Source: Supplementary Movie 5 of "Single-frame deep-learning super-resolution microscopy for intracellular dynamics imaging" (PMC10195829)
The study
The authors develop SFSRM, neural networks that turn one diffraction-limited fluorescence image into a super-resolution image, and apply it to organelles and vesicles in live cells.

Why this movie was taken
To try SFSRM on a different microscope, a point-scanning confocal, over a long recording. Live Beas2B cells express 3XmEmerald-ensconsin (green, microtubules, "MT") and EGFR-mCherry (magenta, EGFR protein, including EGFR-carrying vesicles and endosomes), and were treated with EGF. Recording: 300 time points at 0.4 Hz (one frame per 2.5 s), field 51.2 × 51.2 µm. The movie has parts: it opens on a large single-panel view (scale bar 5 µm); later zoomed parts show two panels side by side (scale bar 1 µm), the left coarse and pixelated, probably the raw confocal image, and the right sharp, probably the SFSRM reconstruction (panels unlabelled in the frame checked). A clock in seconds is printed; it may restart or jump between parts.

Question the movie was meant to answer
How do EGFR-carrying vesicles and nearby microtubules behave over minutes, and how do the two panels differ in what can be seen?

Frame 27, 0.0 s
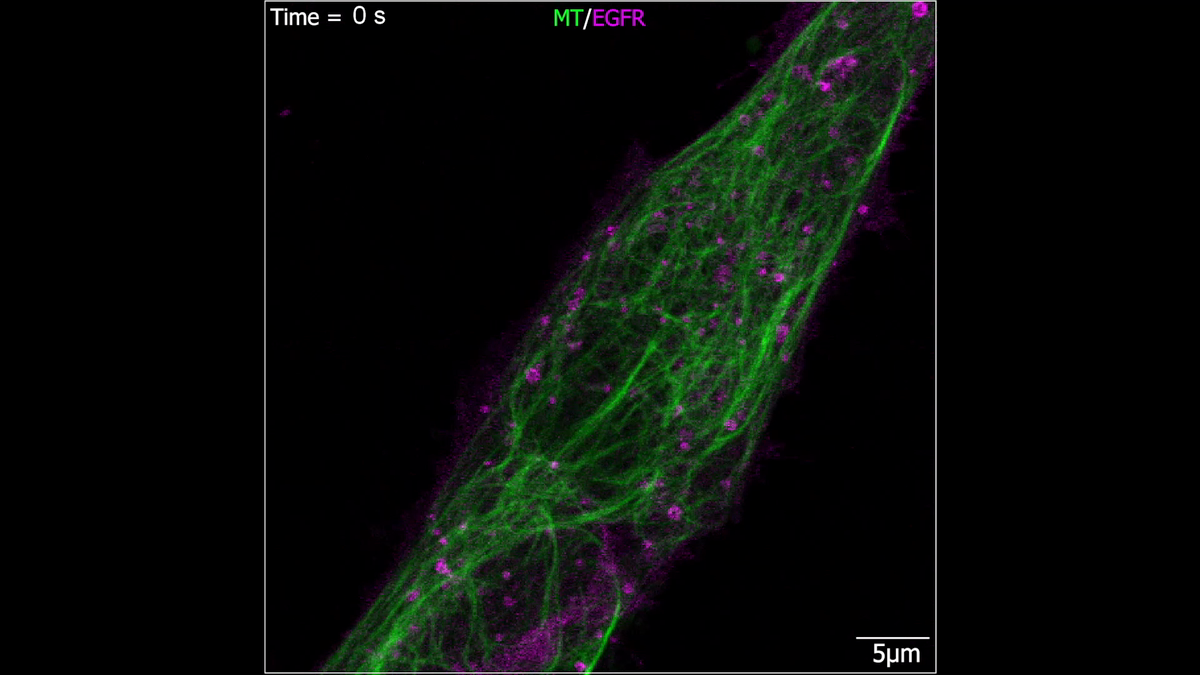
This Beas2B bronchial epithelial cell is sorting a growth-factor receptor along its microtubules. From other work, EGF binding makes EGFR dimerise, signal and enter the cell in small vesicles, which fuse into early endosomes. Dynein generally carries these toward microtubule minus ends, often near the nucleus (PMC7889693), while kinesins pull toward plus ends; the receptor is then recycled to the surface or sent to lysosomes for degradation. Ensconsin binds along the microtubule lattice, so its signal shows the tracks but not their polarity. The recording will test whether EGFR carriers move, pause, switch tracks or meet over minutes, and whether the microtubules themselves shift.

At the start, much EGFR already appears internalised: dozens of discrete puncta lie throughout the cell body, many beside or over microtubules, though overlap in one image does not prove attachment. A few larger, clumped bodies, about 1 µm across, are probably endosomes or clustered vesicles. Receptor also remains at the surface, as a faint fringe with fine protrusions beyond the outermost microtubules and as a denser, diffuse sheet along the outer side of the lower lobe, probably plasma membrane lying or folding within the focal plane. The microtubules bundle along the cell's long margins and form a looser mesh between, giving carriers both long routes and many crossings. Motion and direction cannot yet be judged.

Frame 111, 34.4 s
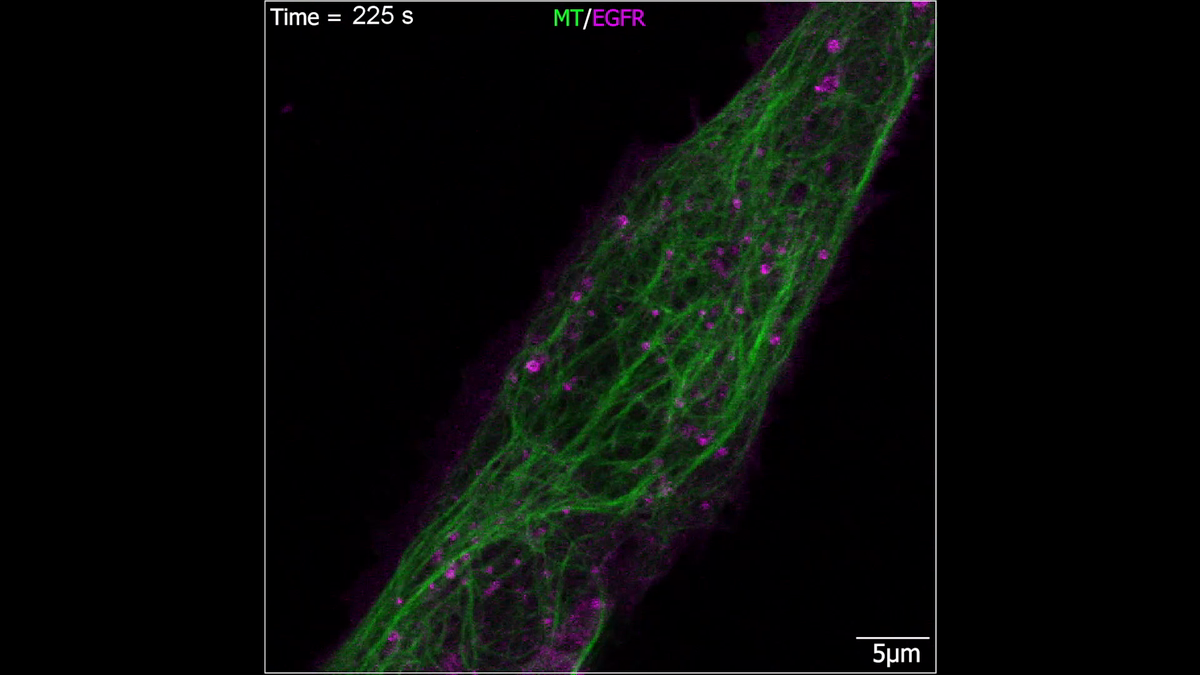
Over these 225 s by the movie's clock, both the EGFR carriers and their tracks rearrange. Beside the sparse central zone, several EGFR bodies gather along the cell margin by 150 s, form a tight cluster by 190 s and appear as one compact, bright body with a fainter one beside it from about 205 s. This could be endosome fusion, which concentrates receptor for sorting, but close stacking or departure of some members would look the same. Near the upper end, a separate body comes down from the cell tip toward a clump, closing from about 3.4 to 1.6 µm by 130 s, while the clump consolidates into one large body. The two then draw apart to about 2.6 µm, so a close approach need not end in fusion. Farther down the upper half, two other bodies touch from about 50 s and show as one after about 110 s. Small puncta redistribute too much to follow by eye.

The diffuse receptor sheet along the lower lobe shrinks toward its outer bundle and fades after about 90 s. Membrane retraction, uptake or a focus shift could do this; nearby receptor signal barely drops, so bleaching is not the main cause.

Microtubules persist as margin bundles, while additional long, parallel ones cross the central zone. In the lower lobe they bow into curves and straighten again. Motor forces, cytoplasmic flow, polymerisation or a slight focus shift could contribute, so carriers probably ride on tracks that themselves move.

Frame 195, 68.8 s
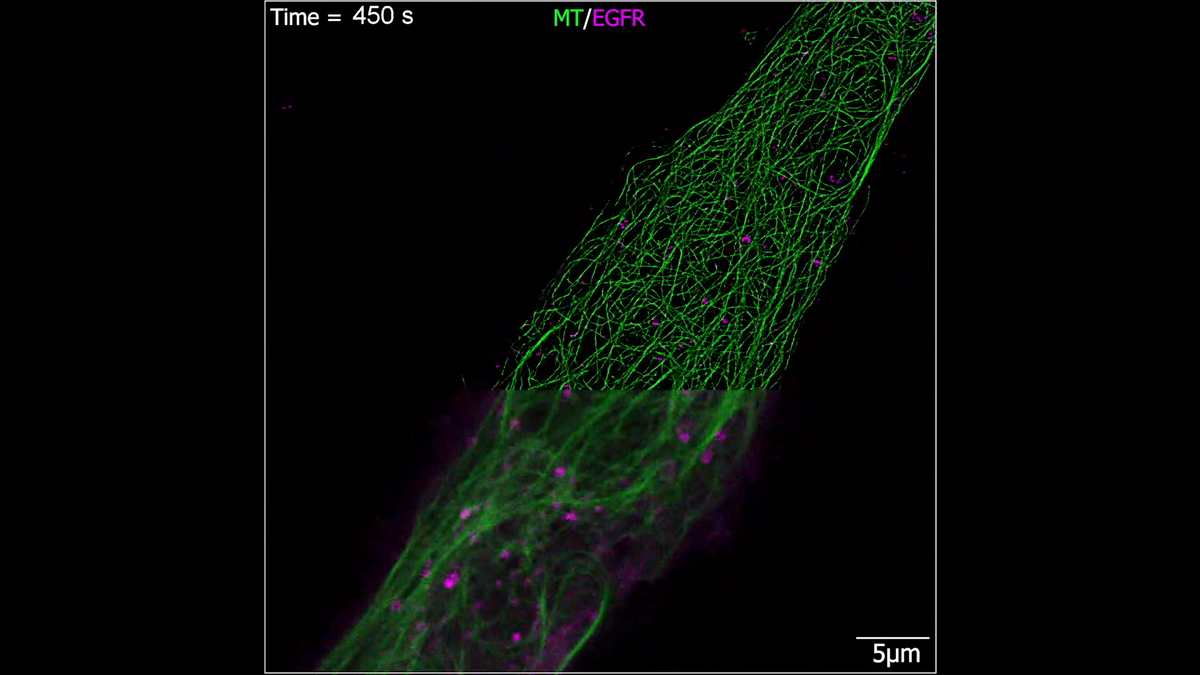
Some EGFR bodies stay nearly parked while others shuttle or rearrange around them. The bright body on the lower bundles keeps within about 1.2 µm from 225 to 450 s, probably tethered or pulled by opposing motors. The body beside the cell margin is more mobile: it travels back and forth along the margin bundle over roughly 3.5 µm between 225 and 430 s. It hops about 1.5 µm within about 5 s near 315 s and falls back over 1 µm near 385 s, while the bundle and neighbouring puncta do not shift with it. Such jumps, at 0.3 µm/s or more, fit motor-driven runs separated by pauses. At 340 s it looks double because a smaller body abuts it; the two are apart again by 365 s, so this is contact without fusion.

In the lower lobe, microtubules bend into a hairpin loop by 415–450 s, suggesting buckling under motor forces or growth against the cell edge.

The view switches progressively to what is probably the SFSRM reconstruction, so the lost surface fringe and sparser EGFR there are not receptor clearance. It separates the hazy mesh into curved, crossing filaments, revealing many possible junctions for carriers. One EGFR body appears ring-like, as expected if receptor lies on an endosome's limiting membrane, but reconstruction could create that shape.

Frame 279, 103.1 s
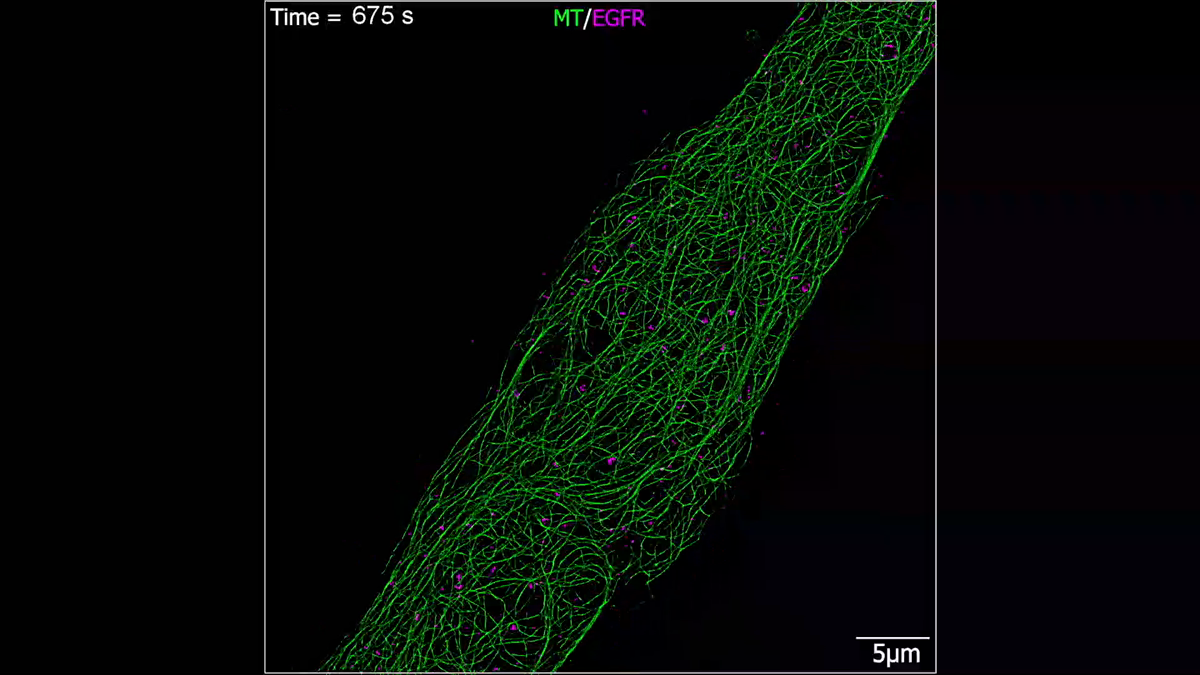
The larger EGFR bodies are now held in place or advance in short hops, while smaller puncta rearrange between snapshots. The bright body on the lower bundles stays within about 1 µm from 450 to 675 s. Once reconstructed it appears as several pieces, which could mean a cluster, though the network may fragment a blurred body. Another, beside the band of parallel microtubules crossing above the lower lobe, advances about 1.4 µm between 525 and 675 s. Most of this comes in about 15 s after 550 s, before and after which it only hovers within about 0.7 µm. Its low average speed therefore hides a hop between long pauses. Even the hop is far slower than the 1–2 µm/s of long endosome runs in other epithelial cells (PMC3167862), so opposing motors, obstruction or tethering are all plausible, but steady drift of the mesh is not.

The lower-lobe loop persists and resolves into several nested, curved filaments, so it is a lasting bent array rather than the brief buckle suggested earlier, probably held by confinement and crosslinks. Nearby, edge microtubules curl back at 565 s but splay outward by 600 s, suggesting that the periphery remodels faster.

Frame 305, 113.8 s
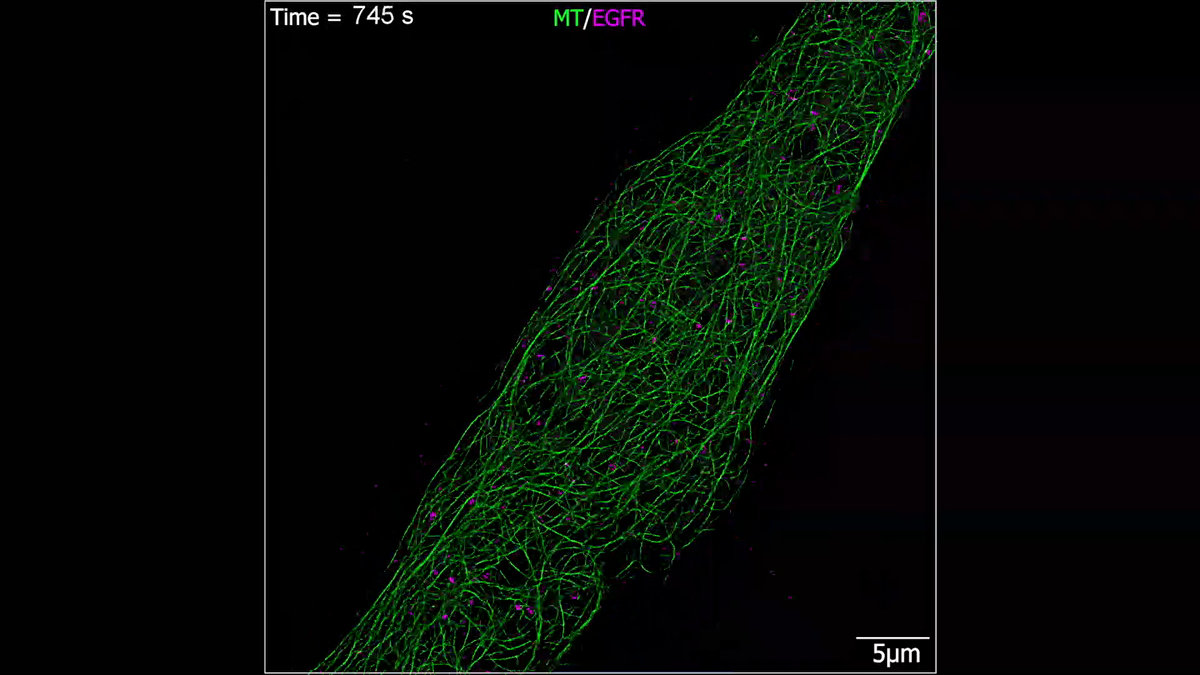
The larger EGFR bodies stay local while the cell's edge microtubules remodel around them. The body above the parallel microtubule band makes one brief excursion: it moves about 1 µm away by 686 s and is back near its starting place by 702 s, then hovers within about 0.8 µm. An out-and-back trip of this kind fits a short motor pull that is reversed or tied back, so the body is confined but not fixed. Another body beside the sparse zone holds its place, perhaps tethered or caught at filament crossings. Smaller puncta still rearrange too much to trace individually.

At the notch above the lower lobe, microtubules that reached outward curl into hooks by 715 s, partly straighten, then curl again at 745 s. Growth against a retreating edge or motor-driven bending could do this. Higher on the same margin, a tuft of filaments that splays outward at 675 s is mostly gone by 686 s, through shortening or folding inward, while one filament lying just outside the margin bundle below it persists from about 690 to 745 s. The lower-lobe arcs persist but look less orderly at 745 s, where weaker signal may have degraded the reconstruction.

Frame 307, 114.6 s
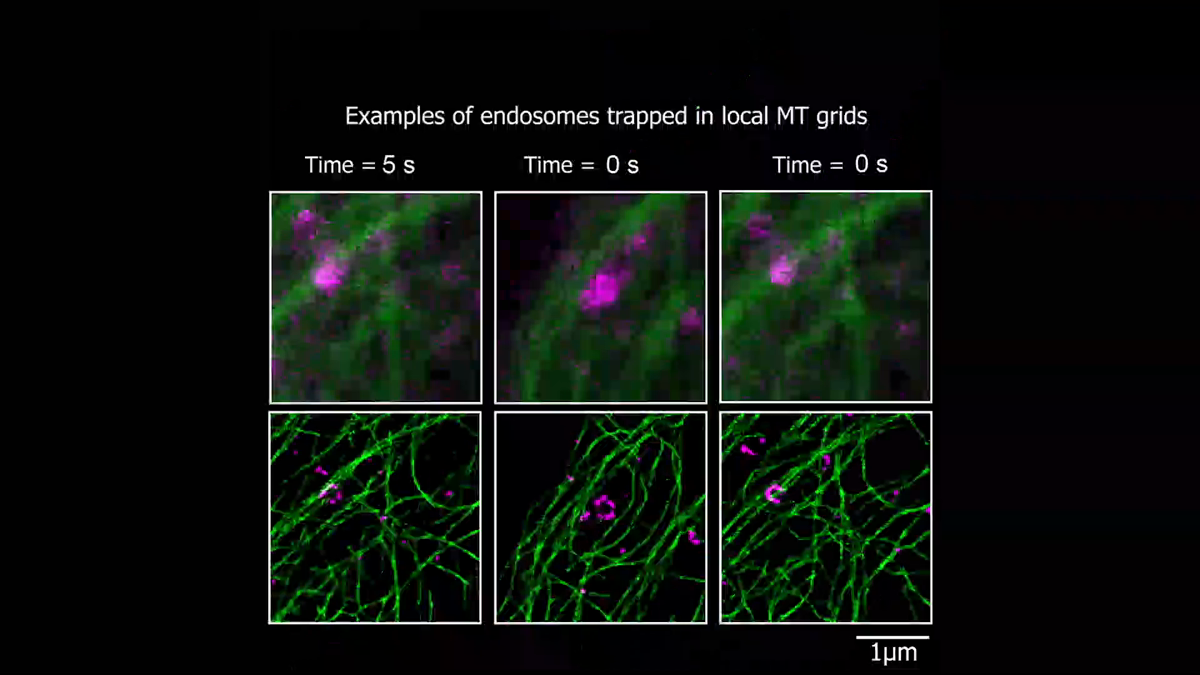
The movie now returns to single large EGFR endosomes, which the authors title as trapped in local microtubule grids. These are enlarged replays of endosomes already seen: the middle one is the shuttling body beside the cell margin, from about 210 s of the whole-cell clock, and both outer views show the bright body on the lower bundles, from about 200 s. The outer pair are therefore the same endosome about 5 s apart. The printed bar does not match this enlargement, so true lengths are about 1.8 times what it suggests.

In the middle example, receptor forms a beaded ring about 0.5–0.6 µm across, in a gap between curved filaments. This fits EGFR on the limiting membrane of one endosome, with a small neighbour that could be docking, budding or just passing. The outer endosome lies beside a microtubule bundle near crossing filaments, but its open ring at one time is several pieces at the other, while the probable raw image above shows one blob in both.

Fragmentation is therefore weaker evidence for a cluster than I suggested earlier. Crossings could block an endosome or let opposing motors grip several tracks, but trapping itself still needs to be shown over time.

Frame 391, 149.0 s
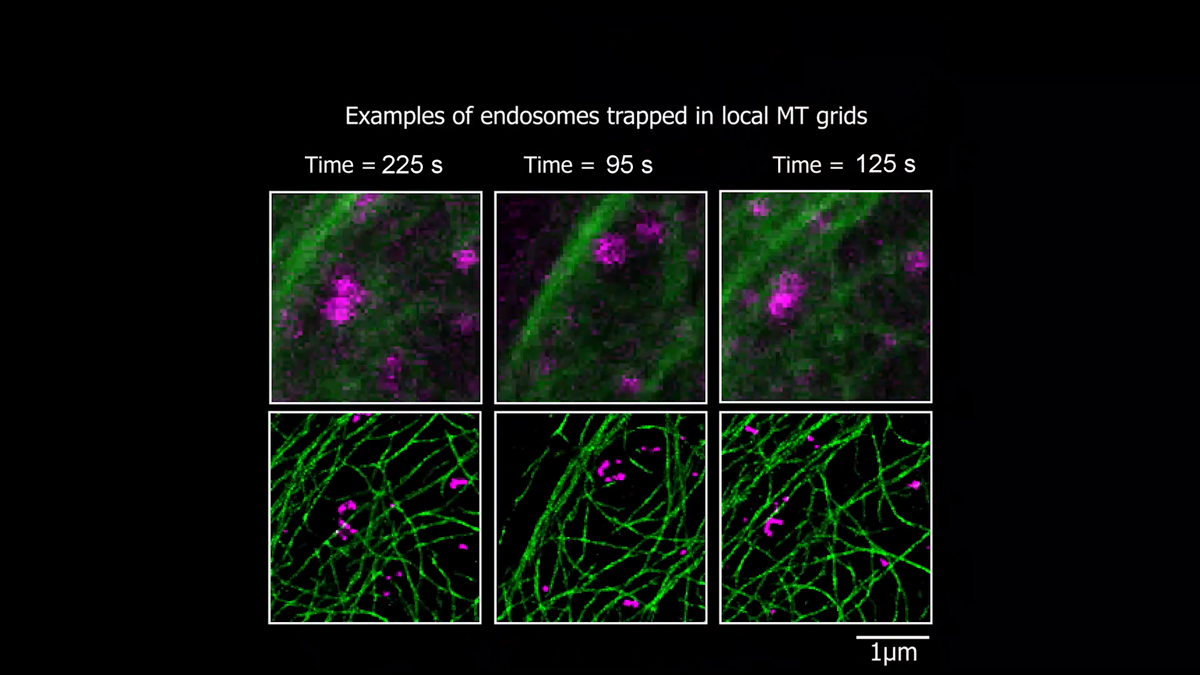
The large EGFR endosomes jostle locally without leaving, which supports confinement better than the opening snapshots could. The two outer views keep showing one endosome: the same images recur at different printed times because their clocks run at different rates, so this is one case, not two. It stays within about 1.4 µm through the left-hand view, separating from the margin bundle by 75 s and then hovering among finer crossing filaments. A fainter body that abuts it around 45–65 s on that clock is no longer distinct by 100 s, so it may have joined or left.

The middle endosome repeatedly reverses beside the margin bundle over about 2.3 µm. At 65–70 s it hops about 1.5 µm along the margin within about 5 s by the whole-cell clock, then slips back over the following seconds, while its neighbours and the bundle do not shift with it. Motors can evidently move it at 0.3 µm/s or more. From other work, opposing dynein and kinesin alone can produce such runs, pauses and reversals (PMC10662051), though nearby filaments may also stop it.

The grid itself remodels: curved margin filaments beside the middle endosome gather into a tighter bundle, so any cage is temporary. Receptor rings keep becoming arcs or pieces while the raw signal usually remains one body, so these shapes do not establish fission.

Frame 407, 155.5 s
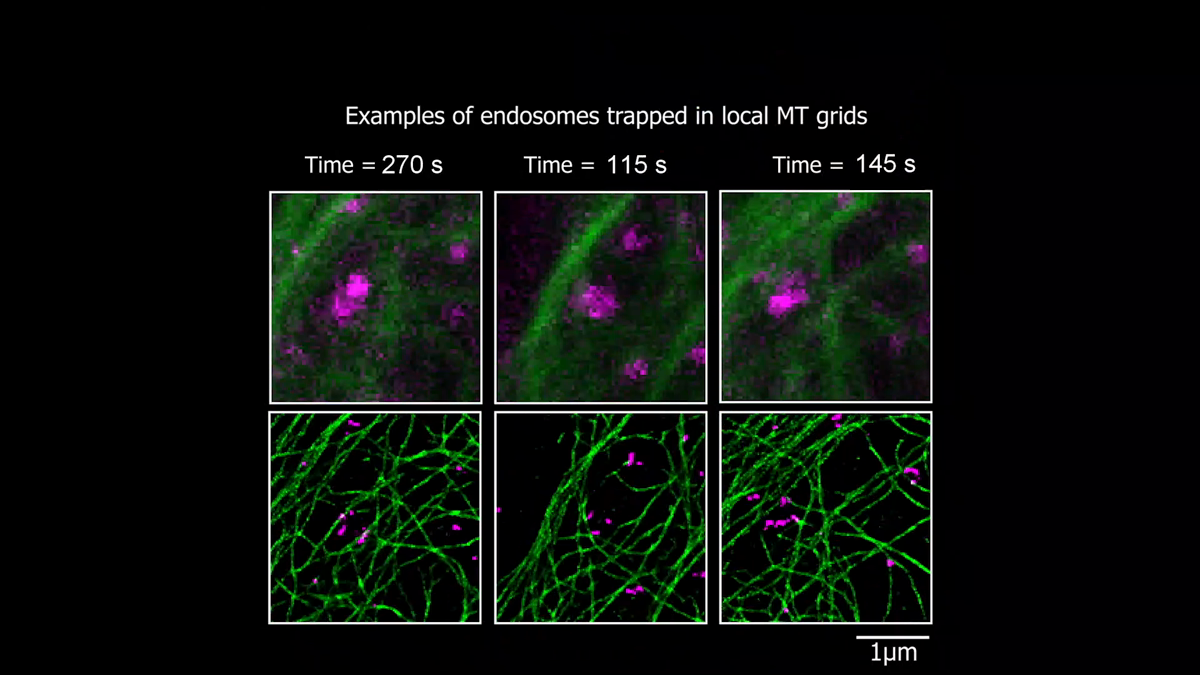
The middle endosome makes another fast run, so its confinement is looser than the outer endosome's. It hugs the cell-margin bundle at 100–105 s, then moves about 2 µm back alongside it by 110 s and barely farther by 115 s. The whole-cell clock allows about 5 s for this, or roughly 0.4 µm/s. The bundle and neighbouring puncta do not shift as far with it, so a motor pull is likelier than drift. With the opposite hop at 65–70 s, it looks like a carrier that shuttles along one bundle between stops. The abrupt start and stop fit a brief win in a tug-of-war or an obstacle ahead, but track polarity is unknown, so dynein and kinesin cannot be told apart.

The outer endosome moves at most about 0.6 µm in the left-hand view and about 0.3 µm in the earlier stretch shown on the right. On the left it turns from upright to sideways to oblique and looks two-lobed in the raw signal, suggesting a pivoting doublet held in place. Its reconstructed microtubules vanish only at 250 s, a network lapse rather than depolymerisation. In the right-hand view, raw microtubule signal gathers into thicker strands around a gap, while the endosome stays put.

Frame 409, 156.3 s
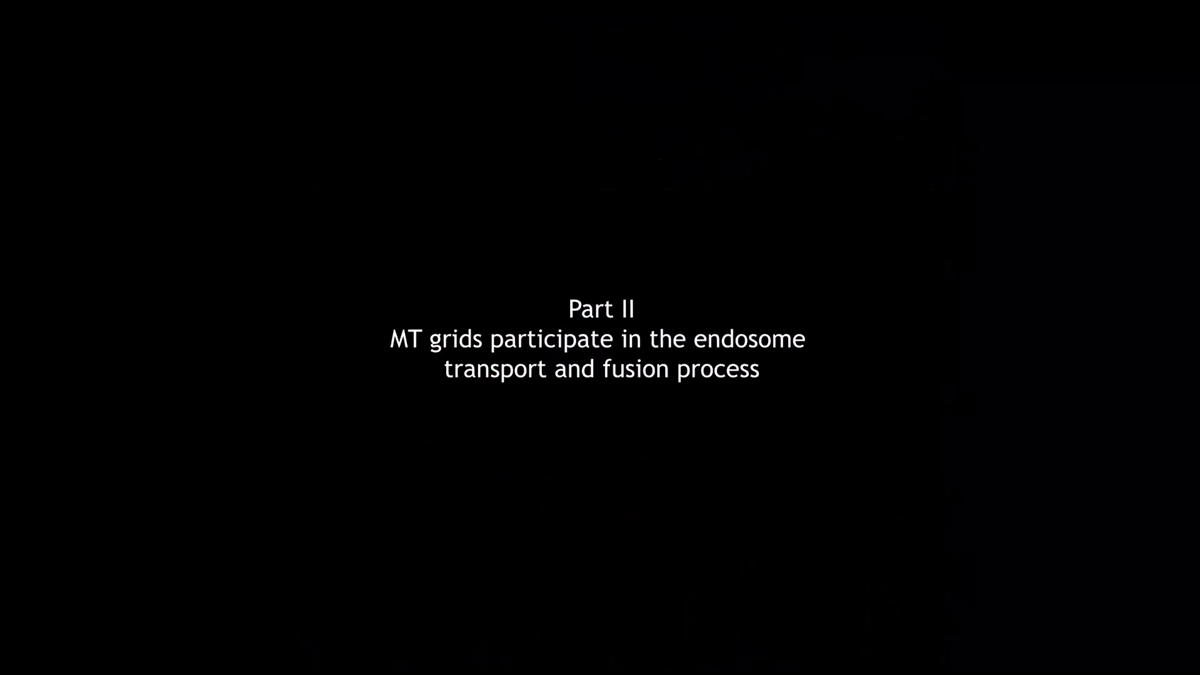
No cell is in view now: a title card ends the trapped-endosome excerpts and gives the authors' next claim, that microtubule grids take part in endosome transport and fusion. The two endosomes, one of them shown twice, were still beside their filaments when last seen, so those excerpts show local confinement, and two fast runs along one bundle, but neither final escape nor established fusion.

The two ideas could fit together. Crossings that stall a carrier might also hold two endosomes close long enough to fuse. From other work, early endosomes need Rab5 and tethers such as EEA1 to dock, then SNAREs to merge their membranes; microtubules probably only help by delivering and retaining the partners.

Convincing fusion would be two raw EGFR bodies becoming one that stays single, moves as a unit and keeps roughly their combined signal. Docking or overlap in depth could mimic a brief merger, and the reconstruction's changing fragments cannot settle it alone.

